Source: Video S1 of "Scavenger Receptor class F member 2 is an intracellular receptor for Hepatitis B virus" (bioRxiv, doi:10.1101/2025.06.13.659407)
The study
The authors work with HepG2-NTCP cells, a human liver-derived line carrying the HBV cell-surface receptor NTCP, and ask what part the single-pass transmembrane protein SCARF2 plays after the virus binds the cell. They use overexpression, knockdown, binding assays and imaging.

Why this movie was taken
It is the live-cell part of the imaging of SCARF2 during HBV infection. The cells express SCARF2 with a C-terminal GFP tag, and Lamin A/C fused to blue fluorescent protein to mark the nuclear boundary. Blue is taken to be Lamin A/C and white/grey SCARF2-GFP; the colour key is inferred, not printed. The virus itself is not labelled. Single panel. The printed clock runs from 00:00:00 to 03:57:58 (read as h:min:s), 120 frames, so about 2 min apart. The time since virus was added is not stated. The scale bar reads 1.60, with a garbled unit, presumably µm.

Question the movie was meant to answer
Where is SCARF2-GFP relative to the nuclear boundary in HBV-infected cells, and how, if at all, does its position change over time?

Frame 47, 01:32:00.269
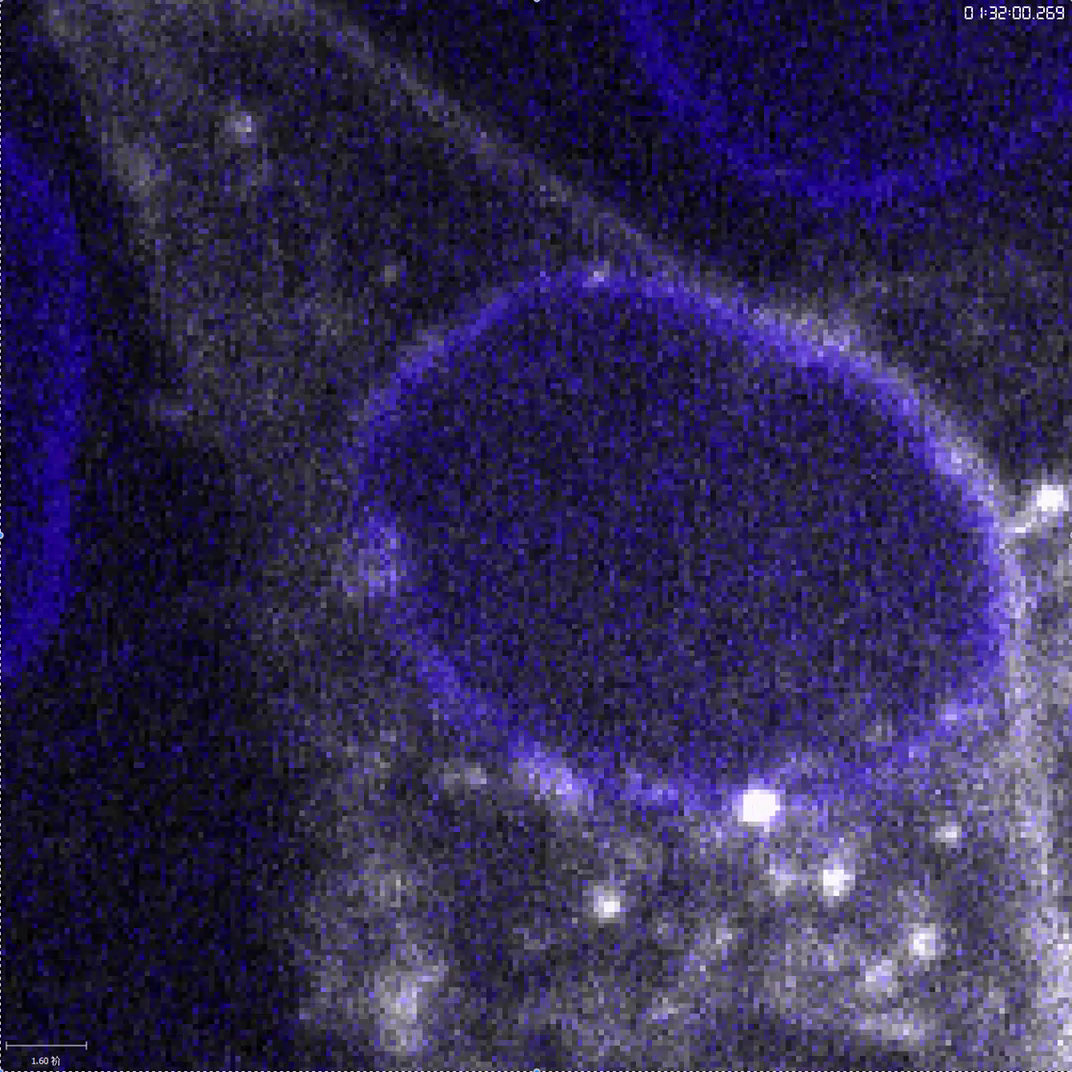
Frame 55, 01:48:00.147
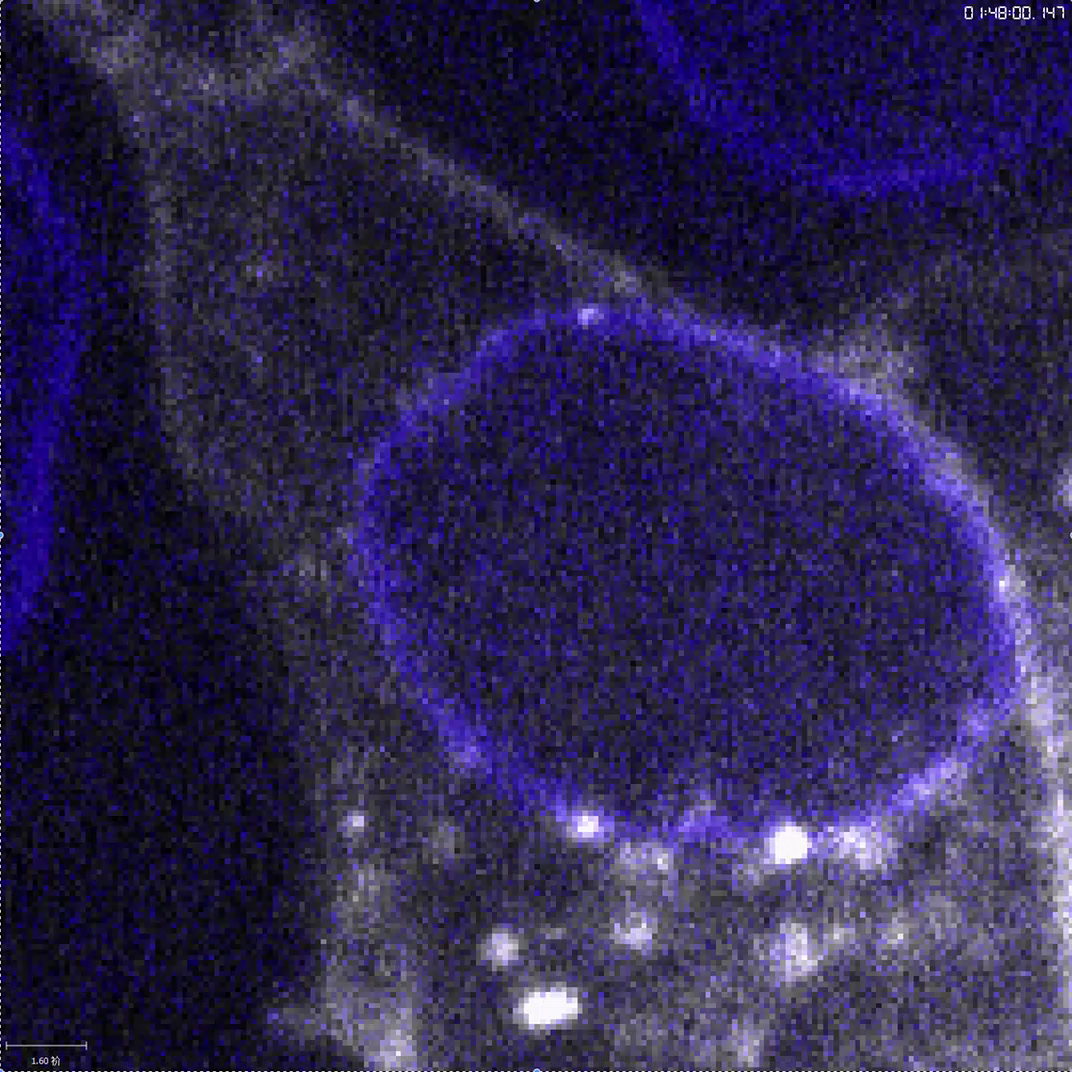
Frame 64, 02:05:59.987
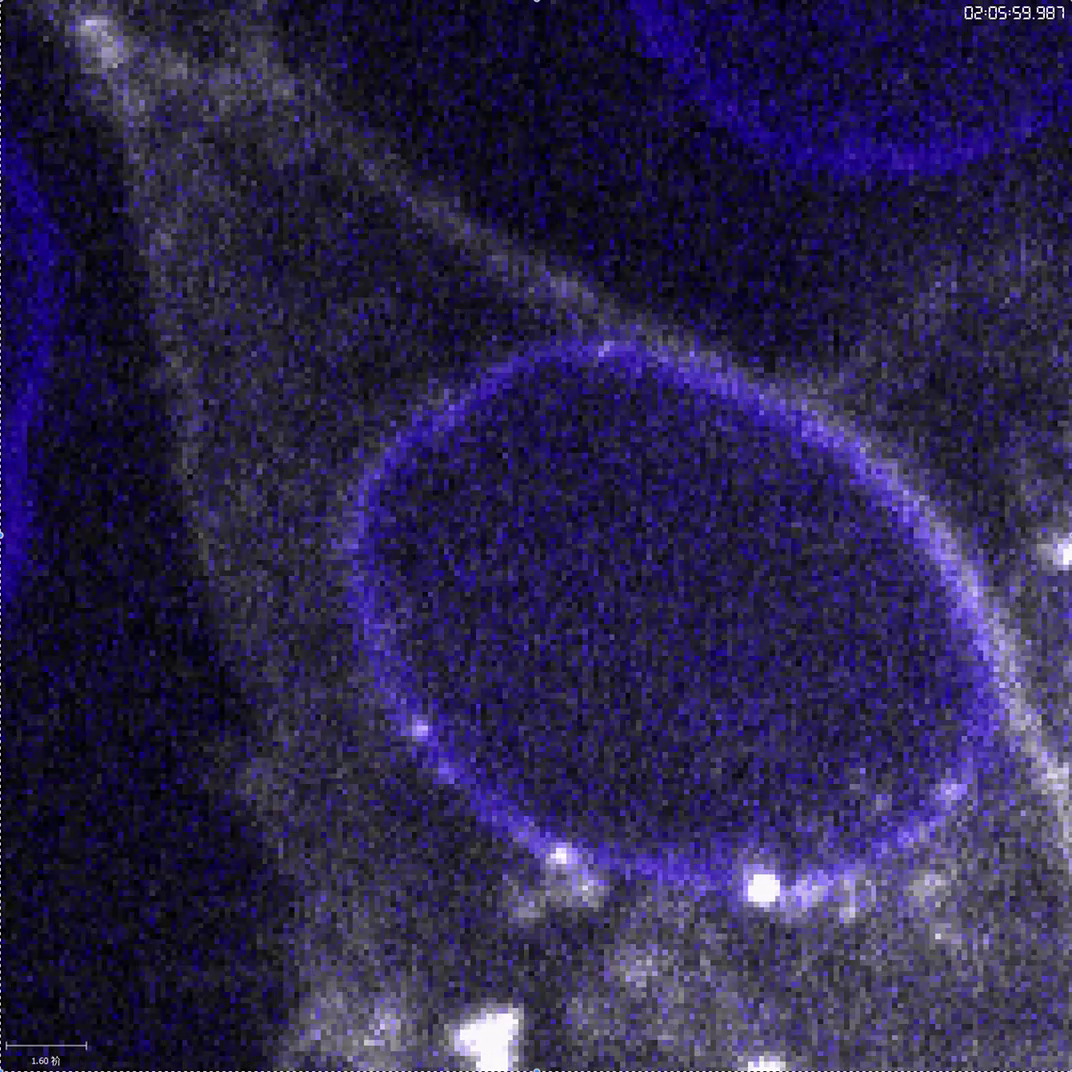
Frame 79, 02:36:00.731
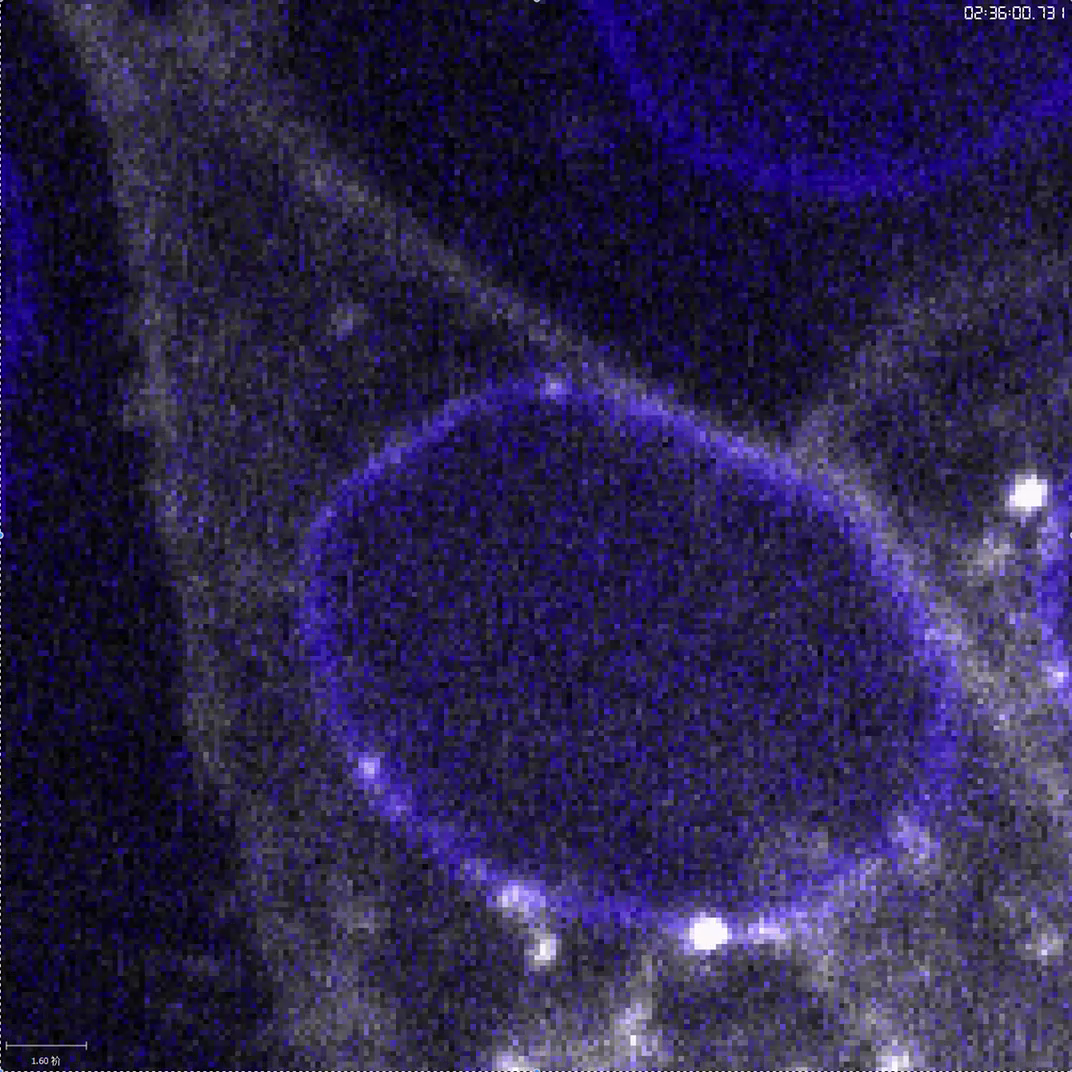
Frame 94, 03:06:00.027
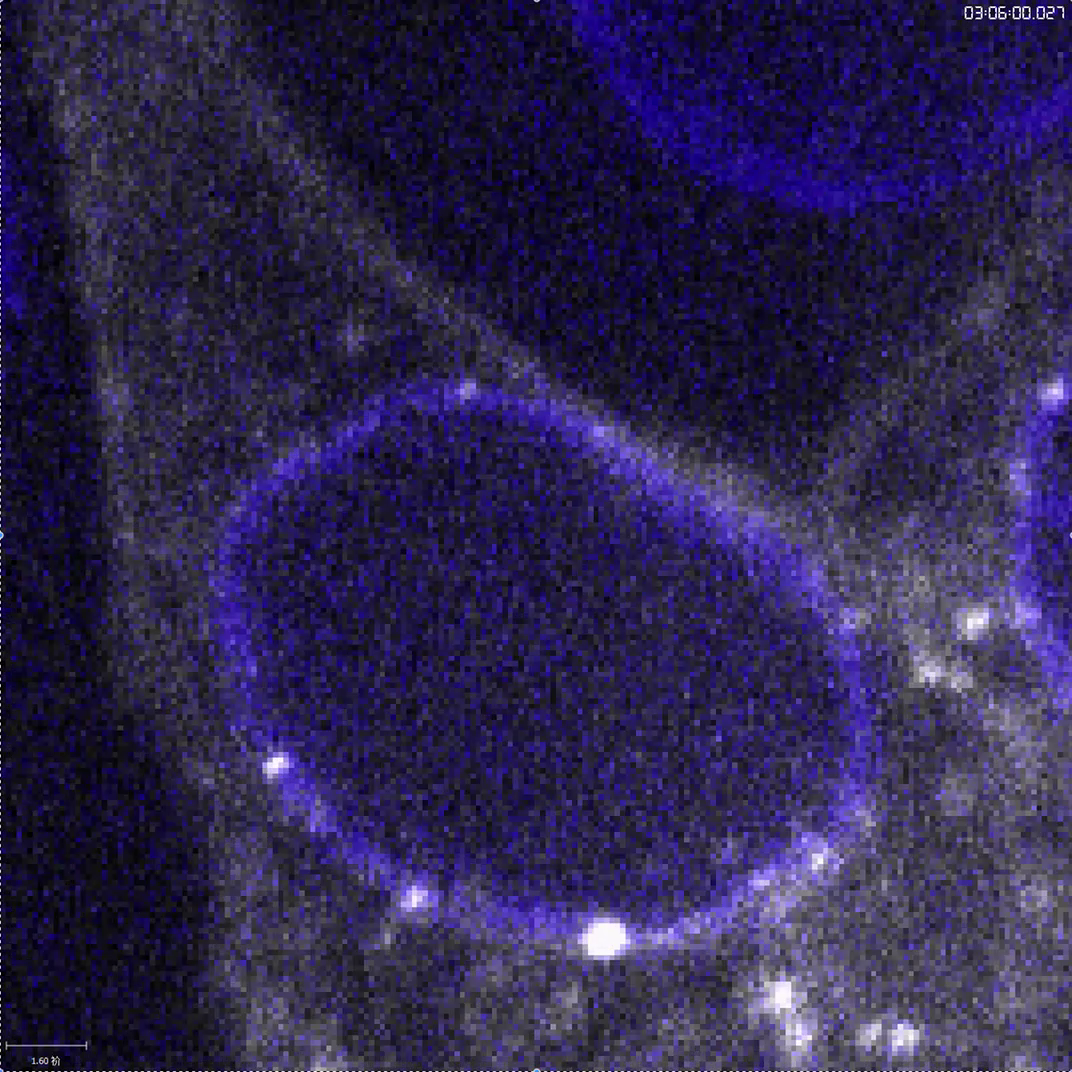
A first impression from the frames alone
A SCARF2-GFP punctum stays at one point about 0.6 µm inside the lamina for nearly two hours. Frames show a faint punctum, sometimes two, recurring at the same place relative to the envelope sites and riding with the nucleus as it slides. The deeper nucleoplasm stays clear. Persistence at one point argues against noise and against a carrier on its way inward. Inference: an ER- or late-endosome-filled nuclear envelope invagination, an inner-membrane domain, or an envelope spot just above or below the plane. Late endosomes are known to enter envelope invaginations in other cells (PMC5362417). If real, this would be an unusual place for a surface scavenger receptor. Lamin A/C is not clearly raised there, so a lamina-lined recess is not shown.

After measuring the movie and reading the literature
Fixed receptor spot appears just inside nuclear rim
In one nucleus, one spot of the tagged receptor SCARF2 stayed about half a micrometre inside the nuclear rim for nearly two hours and moved with the nucleus, but a single optical slice cannot tell whether it sat on the sloping nuclear surface, in a small dent, or inside the nucleus.

What decides this finding cannot be tested here: there is no z-stack, no marker of the inner membrane, pores or late endosomes, and no uninfected movie. What follows concerns one main spot in one nucleus.

SCARF2-GFP marks moving cytoplasmic vesicles and bright, stable spots on the nuclear rim. The first reader noticed a weaker spot just inside the rim. It is real. With every frame straightened to the traced lamina, it lies about 3 µm along the rim from the brightest docked spot, 0.5-0.7 µm inside the lamin peak. It exceeds background at equal depth in 55 of 55 frames from 40 to 94, about 1 h 48 min, and the registered average stays well above the nucleoplasm. It moves with the nucleus. A fainter neighbour lies about 1.6 µm away. Arc position is steady; depth varies from about 0.45 to 0.75 µm.

I favour, at about 50%, a spot docked on the sloping envelope just out of plane. It keeps station with rim-docked sites, is slightly broader than most rim spots, and early in the movie the left side of this nucleus shows GFP spots inside an obliquely viewed lamina. The evidence is not strong. The lamina is not broadened at the later spot. A shared depth change with the neighbour looked like tilt (rho 0.56), but failed after detrending (p 0.14) and differencing (rho -0.04), and depth did not follow nuclear area.

An envelope dent is the first rival. Lamin A/C at the spot is not raised (-2.2±1.7 grey, at most 1.9% of rim contrast, while GFP is up 38), which argues against a lamin-lined recess such as those published but not a lamin-poor or tiny one. An intranuclear body is the second. The paper's own antibody images show SCARF2 spots within nuclear outlines, including cells with no stated infection (Figs 4, S4, S9b), though SIM and immuno-EM place the GFP fusion outside the nuclear basket. A ghost is unlikely, since the anchor is equally saturated when the inner spot is absent or dim.

The paper describes the movie only as SCARF2 migrating to and residing on the envelope. Static spots within outlines are pictured, even in the antibody-blocked control (Fig. 5b), but not discussed, so no link to virus entry can be assumed. Static envelope-docked endosomes are known, as are endosomes in envelope pockets. What remains new is one long-lived live example whose compartment is unknown.

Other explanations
1. Small envelope indentation or invagination holding an endosome or ER, about 22%. For: stable, rides with the nucleus; published in other cells. Against: lamin A/C excess at P3 below 1.9% of rim contrast, whereas published ones are surrounded by lamin B1; no neck to the rim evident. A lamin A/C-poor or sub-resolution recess is not excluded.
2. Intranuclear body or inner-membrane domain containing SCARF2, about 18%. For: endogenous SCARF2 staining shows spots within nuclear outlines in Figs 4b-d, S4 and S9b. Against: the stain could be non-specific or out of plane; SIM and immuno-EM of the GFP fusion place it on the cytoplasmic side of pores; P3 hugs the rim and the deeper nucleoplasm is clear.
3. Autofluorescent or unrelated granule, about 6%; not testable.
4. Optical ghost of the saturated anchor, about 4%. For: constant screen vector, because the nucleus hardly rotates. Against: anchor saturation is similar when P3 is absent or dim (41-52% of pixels in f20-38, 41-50% in f95-120; P3 contrast 5-18) and when it is bright (42-55% in f45-94; contrast 38-52).
5. Noise, or a carrier moving inward: rejected (55 of 55 frames; no progress to the deep nucleoplasm).

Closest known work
Nearest, PMC4579783 (opened at passages): nuclear envelope-associated endosomes, largely static and docked on the envelope, seen live. Same: long-lived docked endosomes. Differs: toxin cargo.
PMC5362417 (opened at passages): Rab7+ late endosomes in envelope invaginations, also live, surrounded by lamin B1. Differs: markers and z-stacks; extracellular-vesicle cargo.
PMC10415338 (opened at passages): HIV-1-laden Rab7+ endosomes promote invaginations. PMC13215604 (opened at passages): HCMV pp65 in Rab7+ structures at invaginations. Both differ in virus, cells and markers.
PMC5584251 (abstract opening only): apparent nucleoplasmic sigma-1 receptor resolved by EM.
Left as new: only that a SCARF2-GFP spot keeps one place just inside the in-plane lamina for about 1 h 48 min, once. My searches found no report of SCARF2 or HBV in nuclear invaginations.

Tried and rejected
Noise: rejected, 55 of 55 frames. Contour error: lamin centroid in the sector within 0.02 µm of zero. Duplicate frames: none. Lamin-lined recess: no lamin rise.
Arguments for my own reading that failed: a rim site at +4.4 µm was not carried inward late in the movie; it stayed at -0.20 to +0.04 µm apart from one misassigned block. Depth-brightness coupling (P3 rho -0.38 after 5-frame smoothing) vanished in independent blocks. Shared P1-P3 drift failed detrending and differencing. In the left-side positive control, lamin at the spot exceeded the other rim at equal depth in frames 7 and 9-14 only, and in frames 1-11 was below its own flanks, partly because bright GFP suppresses blue minus green.

